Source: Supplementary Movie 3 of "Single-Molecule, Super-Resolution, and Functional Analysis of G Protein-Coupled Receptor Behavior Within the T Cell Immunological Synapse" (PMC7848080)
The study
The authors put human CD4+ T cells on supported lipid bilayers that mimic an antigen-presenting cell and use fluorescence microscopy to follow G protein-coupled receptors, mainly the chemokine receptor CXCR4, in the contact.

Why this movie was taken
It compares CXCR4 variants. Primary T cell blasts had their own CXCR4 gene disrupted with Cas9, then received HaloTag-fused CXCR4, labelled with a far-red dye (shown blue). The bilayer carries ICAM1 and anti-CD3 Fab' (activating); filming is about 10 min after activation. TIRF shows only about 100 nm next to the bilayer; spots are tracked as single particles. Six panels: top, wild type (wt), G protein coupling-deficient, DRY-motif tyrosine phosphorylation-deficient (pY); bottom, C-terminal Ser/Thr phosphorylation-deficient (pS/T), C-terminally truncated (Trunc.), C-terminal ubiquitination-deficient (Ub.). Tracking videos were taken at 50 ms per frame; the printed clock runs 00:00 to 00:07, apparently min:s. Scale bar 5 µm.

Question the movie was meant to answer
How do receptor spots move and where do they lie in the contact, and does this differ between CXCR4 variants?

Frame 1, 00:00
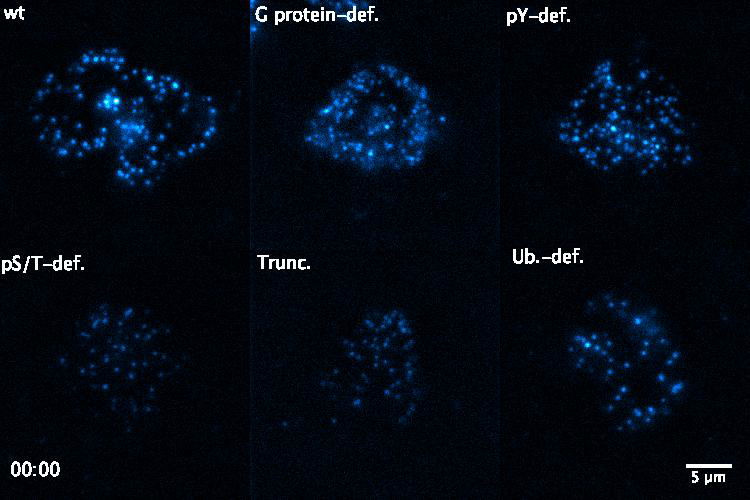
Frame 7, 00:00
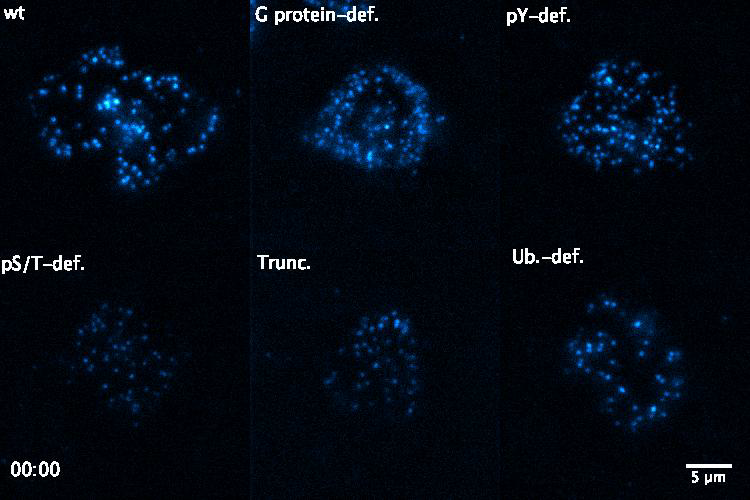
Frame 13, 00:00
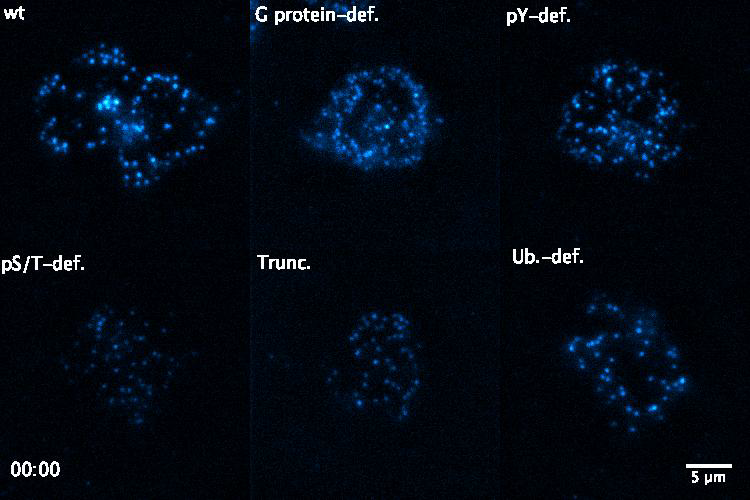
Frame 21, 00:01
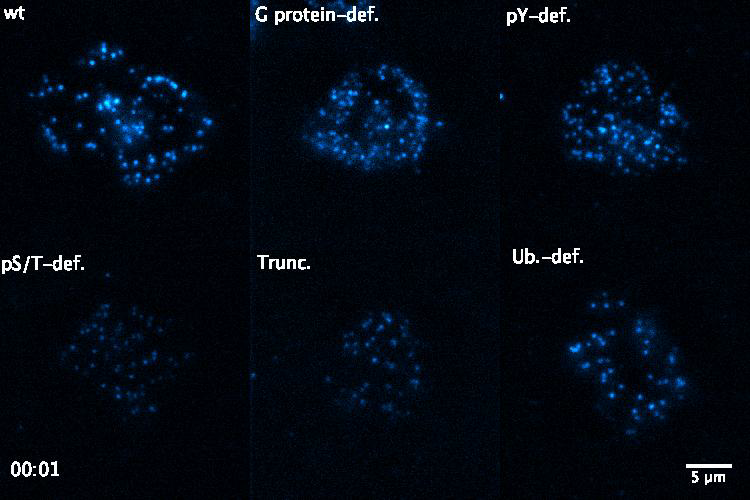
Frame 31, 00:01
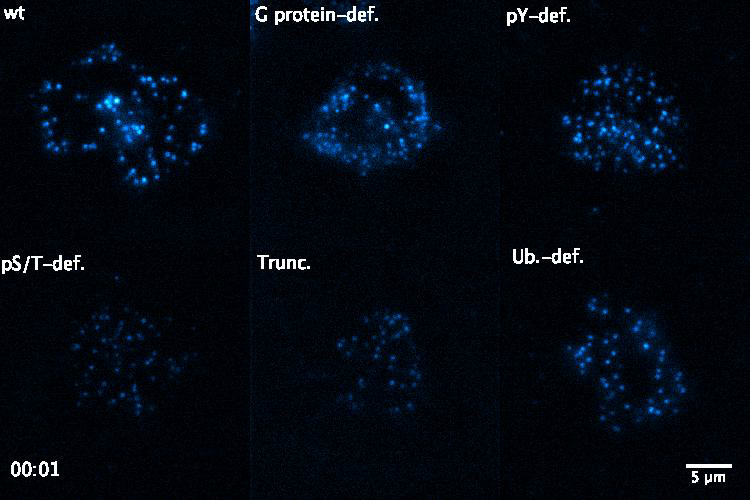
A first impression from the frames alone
Two tail variants move about twice as fast as wild type, while the phosphosite variant does not. From the tracking recorded in the notes: mean diffusion about 0.20 and 0.23 µm²/s against 0.09 for wild type and 0.11 to 0.14 for the others, with many fewer nearly immobile track pieces. A faster truncated receptor is easy to rationalise as loss of tail contacts; a ubiquitination-site mutant behaving alike is less expected. Inference: tail lysines or their ubiquitination might favour tethering or slow complexes independently of phosphosites. One or so cells per variant, and differences in expression and contact state, are strong confounds.

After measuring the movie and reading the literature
CXCR4 tail mutants lose their near-immobile spots
In one filmed cell each, the chemokine receptor CXCR4 moves on average about twice as fast when its tail is cut off or its tail lysines are replaced, mostly because fewer receptors are stuck in the inner contact, and the source paper already plots this loss of stuck receptors across many cells.

What is missing comes first: this movie holds one cell per mutant, no other movie shows a mutant, and nothing here tests ubiquitination itself.

Within those limits the observation holds. With printed text excluded, mean diffusion is 0.099 µm²/s for wild type, 0.126 for the phosphosite mutant, 0.253 for the truncated receptor and 0.215 for the ubiquitination-site mutant. Both tail mutants exceed 13 of 13 other cells measured in four movies (0.088-0.163). A link-free test, whether a spot is still in place after one second, agrees: 0.25, 0.22, 0.06 and 0.07.

What changes is mainly the mixture of motions. In the inner contact, near-immobile pieces are 0.16 for the ubiquitination-site cell and 0.30 for the truncated one, against 0.45-0.79 in 13 of 13 others. In the outer contact the ubiquitination-site cell is unremarkable. Losing the stuck class would account for about half to two thirds of the rise (inference). 'Moves twice as fast' is better read as 'fewer are stuck'.

Artefacts do not produce it. Simulated dense bright and sparse dim fields give equal means, and isolated spots keep the difference; detection threshold barely matters. The clock and scale bar act as false immobile spots, and removing them strengthens the ubiquitination-site result.

Several measurements go against a clean split. The G protein-deficient cell is intermediate, its immobile share overlapping the ubiquitination-site cell. At the paper's 1 µm link the two have the same mean. Single-cell immobile shares carry an error near 0.1 in simulation. The reported fall in active tracks was not seen with my proxy.

The source paper settles most of this. It states that the truncated and ubiquitin-deficient receptors show much less active and subdiffusion, citing this movie, and Figure 4F plots it over about 30 cells each, with the phosphosite mutant like wild type. Its Discussion asks why phosphosite loss does not mimic lysine loss, and warns that lysine-to-arginine change may act without ubiquitin. The truncated construct also lacks the distal lysines, so the two mutants are not independent. A mechanism of tethering by ubiquitin is therefore untested, and the first reader's interpretation is partly supported.

A related case is in print: a truncated WHIM receptor diffuses freely under chemokine. What remains unplotted is a possibly faster free pool of truncated receptor, from one cell and dependent on the linking limit. The finding is real, and it is the paper's own.

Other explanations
1. Cell-to-cell or contact-state variation, as main cause in the movie (about 0.15 with Fig. 4F, higher without). For: one cell per mutant; the G cell is intermediate although Fig. 4F shows that variant as wt-like. Against: 13 of 13 other cells stay below both mutants. Deciding test, many cells at matched density, cannot be run on these movies.
2. Lower spot density or dimness (about 0.05). Against: simulations with equal motion, dense bright and sparse dim, give 0.105 and 0.101 (4 runs each); isolated spots keep the difference; Ub. is as bright as wt (70.7 and 68.0); sparse resting wt and S1PR1 cells stay at 0.13-0.14. Weakness: a simulated mobile sparse dim field set to 20% immobile read 0.32 ± 0.10, so single-cell shares carry about 0.1 error.
3. Centre/edge sampling (about 0.1 as sole cause). Against: the inner contact itself differs. For: much of the Ub. mean difference comes from the centre.
4. Printed text counted as spots: real, but it hides the Ub. effect.
5. Faster free pool as well. Ub.: not shown (0.267 [0.24-0.30] against pY 0.256 [0.24-0.27]). Trunc.: 1 cell, 0.311 [0.28-0.34], highest of 15 cells at a 6 px link and at four mobile cut-offs, but at 9 px the wt 30-min cell is higher (0.398) and pY close (0.321).

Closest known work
- PMC7848080 (source, opened): the nearest. Same variants and same conclusion, about 30 cells per variant by the plot. Left as new: only values in µm²/s, and the inner-contact location of the loss, from one cell each.
- PMC11257845 (WHIM review, opened, passages read): truncated R334X receptors diffuse freely and do not nanocluster with CXCL12. Same direction for a tail truncation; different truncation, ligand-driven, no synapse. A possible primary paper, PMC9173760, could not be opened.
- PMC9315926 (opened, passages read): CXCL12 raises immobile CXCR4 from about 17% to 30%; no tail mutants.
- PMC9963302 (abstract only, a lead): clathrin/ESCRT handling of ubiquitinated TCR at the synapse; not CXCR4.

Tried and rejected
- Pixel autocorrelation: text in the pS/T and Ub. panels dominated it; replaced by text-free spot persistence.
- First inner/outer masks: seized by text in pS/T and Ub.; redone.
- First simulations: single runs were too scattered; repeated four times per setting.
- Bleaching: first-50-frame values keep the difference (wt 0.114, pS/T 0.113, Ub. 0.244, Trunc. 0.247).
- Active-track loss: sought with an alpha>1.2 proxy, not found.
- Faster free pool for Ub.: not separable from pY.

